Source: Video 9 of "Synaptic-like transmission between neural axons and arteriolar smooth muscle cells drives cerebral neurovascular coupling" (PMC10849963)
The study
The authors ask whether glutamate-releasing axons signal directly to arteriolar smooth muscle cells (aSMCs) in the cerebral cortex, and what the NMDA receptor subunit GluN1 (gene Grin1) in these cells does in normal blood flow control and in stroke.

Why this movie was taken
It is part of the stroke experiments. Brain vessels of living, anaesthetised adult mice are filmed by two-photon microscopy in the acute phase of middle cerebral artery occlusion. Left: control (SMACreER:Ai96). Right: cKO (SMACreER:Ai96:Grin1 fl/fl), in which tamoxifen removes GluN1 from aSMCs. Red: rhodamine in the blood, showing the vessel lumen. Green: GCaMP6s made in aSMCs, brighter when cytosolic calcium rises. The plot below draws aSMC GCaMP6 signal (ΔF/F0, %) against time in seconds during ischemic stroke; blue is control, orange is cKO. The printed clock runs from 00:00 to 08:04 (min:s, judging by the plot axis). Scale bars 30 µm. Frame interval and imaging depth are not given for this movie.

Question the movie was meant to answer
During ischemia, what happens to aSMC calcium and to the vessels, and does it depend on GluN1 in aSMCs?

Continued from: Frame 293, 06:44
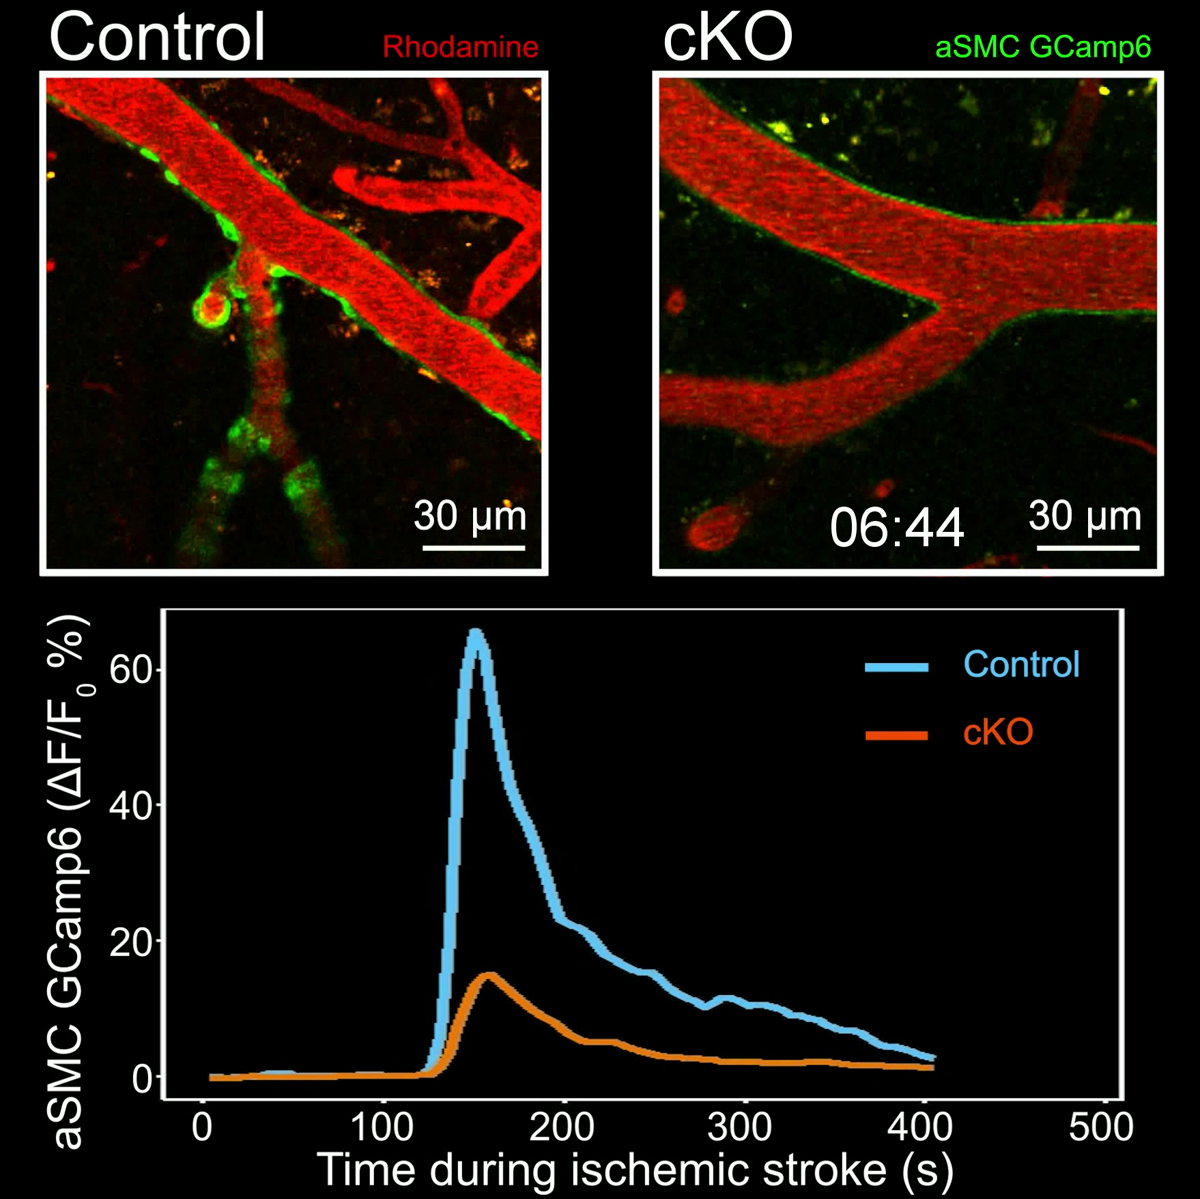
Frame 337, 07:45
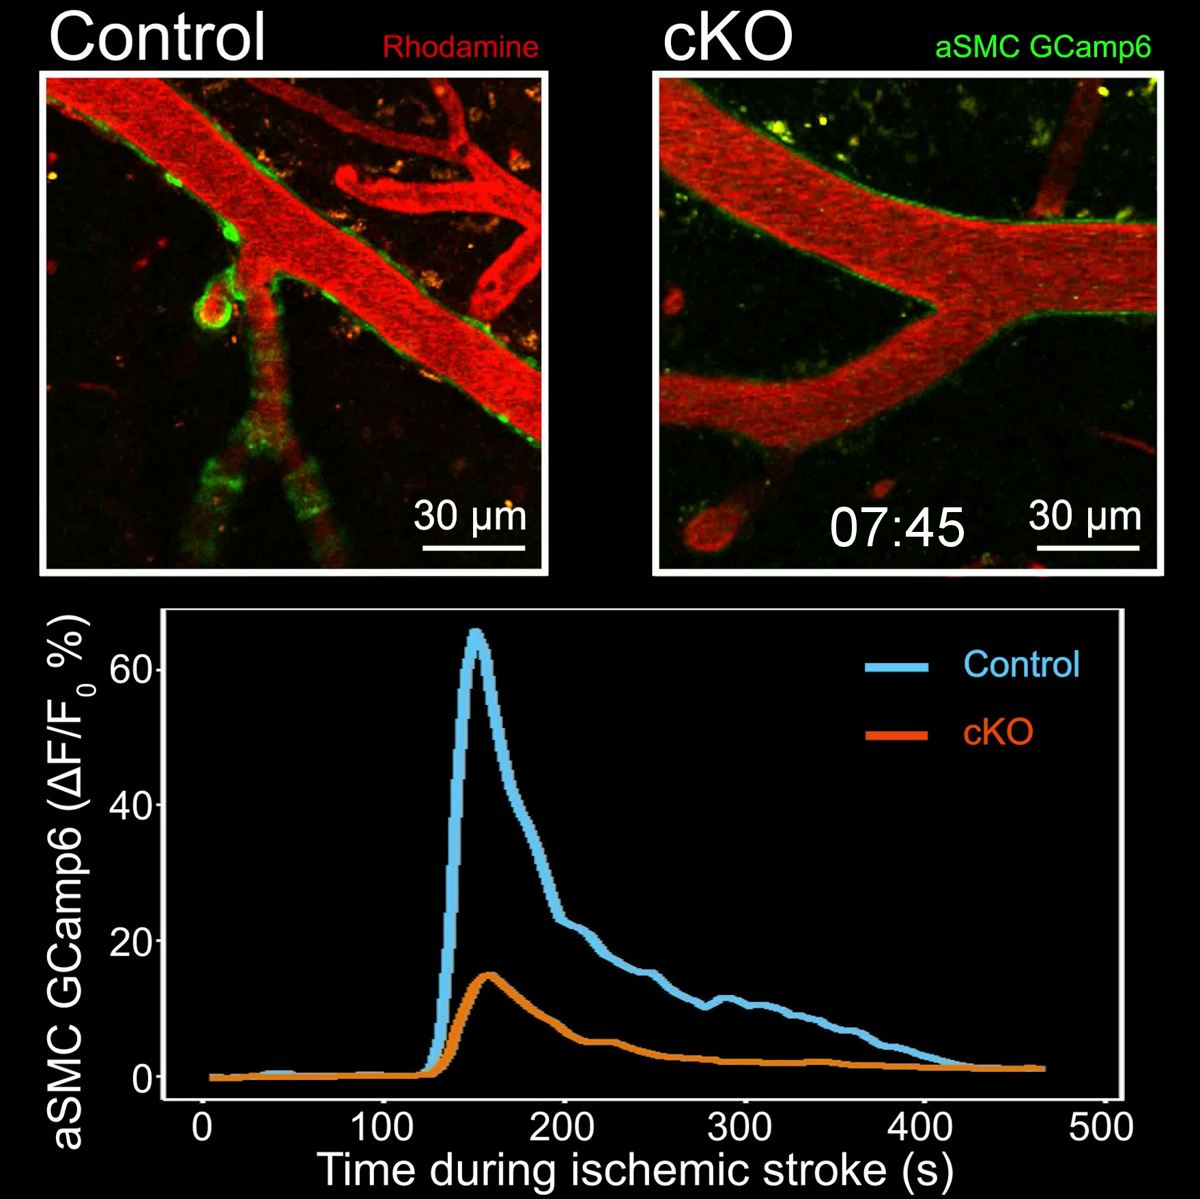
The averaged calcium signal has returned almost to its starting level in both mice, and the traces no longer separate the genotypes. Control GCaMP6s falls from about 3% to 1%, meets the cKO signal near 425-430 s, and both then run flat. The effect of GluN1 loss on the average is therefore seen in the transient and its tail, not in the endpoint. Each signal is scaled to its own baseline, so absolute calcium may still differ.

The control vessel itself has not fully recovered: its trunk remains about 20% narrower than at the start, whereas cKO is back to its starting width, so some tone outlasts the averaged calcium or inflow pressure is lower. Nor are its small branches silent. A band in one daughter dims near 07:05-07:10 and flares near 07:13, 07:25 and 07:38, while the other daughter stays bright with little change and the side vessel keeps its bright ring. This repetition, about every 12 s and confined to one branch, resembles the smooth muscle calcium oscillations that drive vasomotion near 0.1 Hz in other work (PMC10942987), though the flares are irregular over a longer span. Both daughters still carry little rhodamine, so the averaged calcium recovers before downstream filling does. The cKO trunk and branch stay open and steady.

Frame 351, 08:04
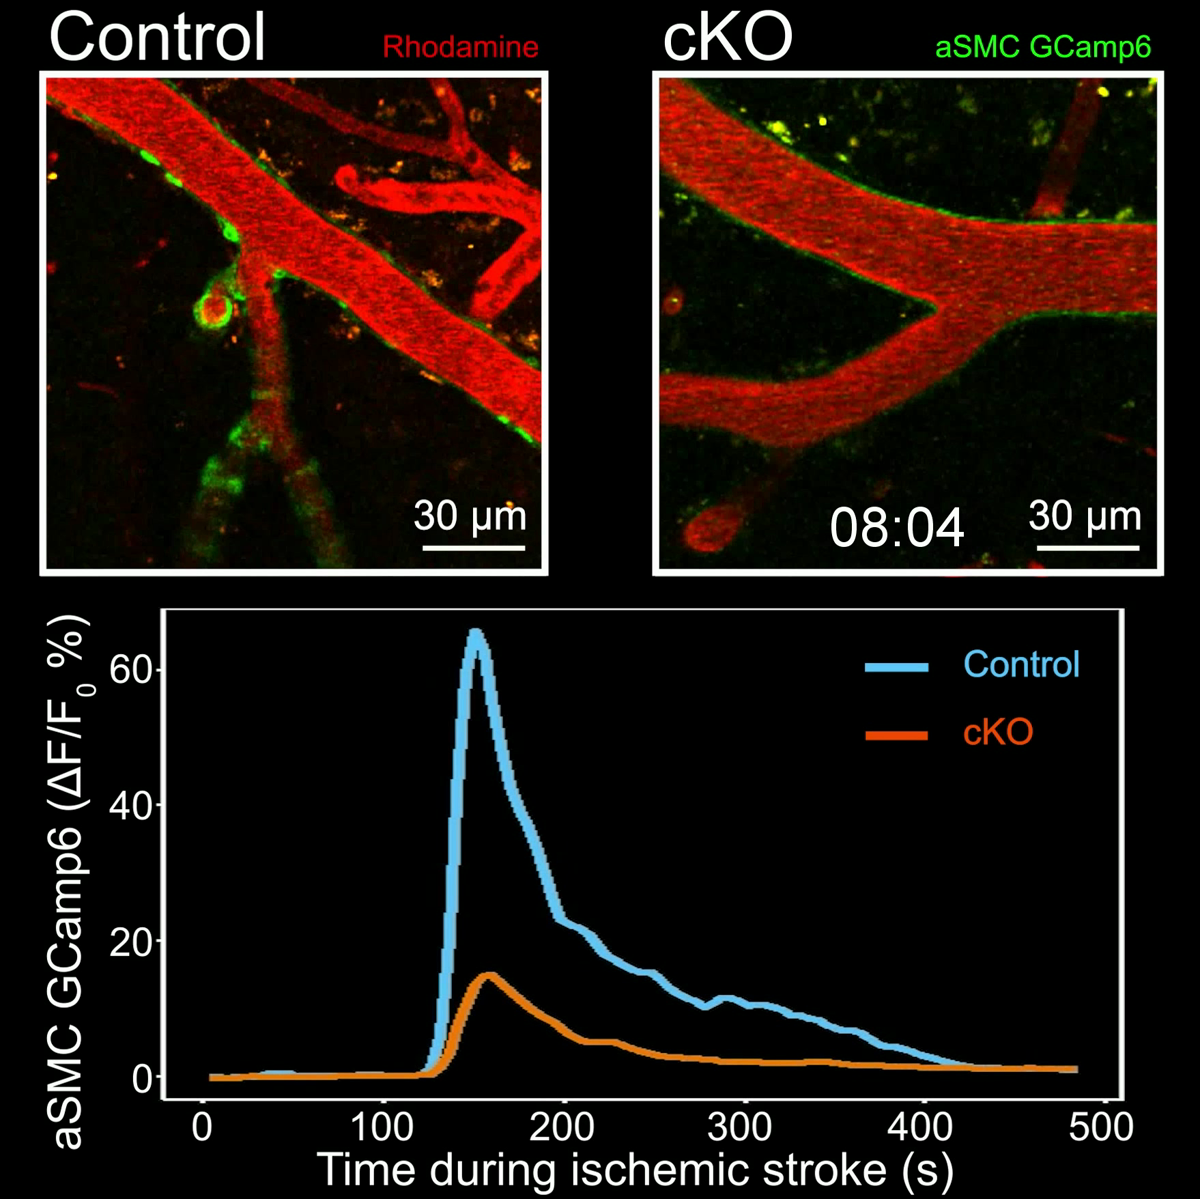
The arteriolar muscle has settled into a new steady state that differs between the mice. Both GCaMP6s averages stay flat and superimposed near 1%, and no second wave appears before the movie ends. The control trunk holds at about 80% of its starting width, while the cKO trunk is fully back to its own.

In control, local tone still shifts. Muscle bands along the stem branch and in one daughter fade by 08:04, and rhodamine becomes somewhat easier to follow through the fork into that daughter. The other daughter and the side vessel stay bright, well above their level before the event. This fits patchy relaxation as local calcium falls, but similar fading has reversed before and a small focus shift could contribute, so lasting refilling is not shown.

Over the whole movie, muscle without GluN1 had a calcium peak about one-quarter of control's; its trunk narrowed by about 45% and reopened quickly, instead of nearly collapsing and staying narrowed. This supports GluN1 amplifying and prolonging constriction, probably through glutamate released during a depolarization wave, alongside a GluN1-independent calcium source. With one vessel per genotype and neither glutamate nor depolarization imaged, differences in vessel size or ischemic severity remain possible.

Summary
Arteriolar smooth muscle sets cortical blood supply: rising calcium activates myosin and narrows the lumen, and clearing calcium lets it reopen. For the first two minutes average calcium and width stayed steady in both mice. Near 125-130 s both muscles left rest abruptly, probably because a spreading depolarization released potassium and glutamate, though neither was imaged. In control, constriction spread along the trunk from about 02:17 to 02:26, leaving a thread of plasma, and GCaMP6s peaked near 65% at about 150 s. Without GluN1 it peaked near 15% slightly later; the trunk narrowed from 25-26 to about 13.5 µm, a loss of about 45%, but stayed open. The cKO trunk regained half its lost width within about 15 s of its narrowest point, the control trunk only after 75-100 s. Both traces met near 1% at 425-430 s and stayed flat to 08:04, with no second wave. By then the cKO trunk was back to its starting width, whereas the control trunk remained about 20% narrower, with active muscle bands and less plasma in its branches than at the start.

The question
The movie answers partly. During ischemia, aSMC calcium surges once and the arteriole constricts, then recovers over minutes. The surge is about four times smaller without GluN1, and constriction is shallower and shorter: 02:17 shows onset with similar narrowing in both, 02:26 the control trunk near collapse beside a half-open cKO trunk, and 02:46 a cKO trunk already at three-quarters of its width. The substantial cKO constriction shows a GluN1-independent source too, perhaps voltage-gated calcium channels. A companion stroke movie of this study (Supplementary Video 8) agrees: neuronal depolarization signals of similar size accompany about 75% narrowing in control and 36% in cKO. The frames fit GluN1 amplifying and prolonging constriction, but show one field per genotype, with vessels of different geometry and no measure of glutamate, depolarization or ischemic severity. Whether the traces come from these vessels alone is not stated. Red-cell flow was not measured.

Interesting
1. Control constriction advanced at about 30-40 µm/s up to the branch point, then at about 10 µm/s beyond it, in sharp segmental steps, and calcium arrived late there too. The muscle may follow a passing depolarization or pass calcium between cells. Spread is clear; its cause is uncertain. Imaging extracellular glutamate or potassium alongside aSMC calcium, with and without gap-junction block, would separate these.

2. Calcium traces halved in similar times (35-40 s), yet the control lumen reopened several times more slowly, stayed narrower, and one daughter branch kept flaring independently of the other. Lasting local tone, calcium sensitization or low inflow pressure could prolong ischemia downstream; I am moderately sure the lag is real. Segment-specific calcium traces with red-cell line scans, plus a Rho-kinase inhibitor or a local vasodilator, would test it.

3. At 02:17-02:19 the cKO trunk had lost up to a quarter to a third of its width and the branch more, when GCaMP6s was up only 3-7%. Contraction may need little extra calcium, and GluN1 may mainly add the excess that closes the vessel. I have moderate confidence in the trunk narrowing and less in the branch, because focus may exaggerate it there. Simultaneous calcium and diameter in several vessels, with L-type channel block in cKO, would test it.

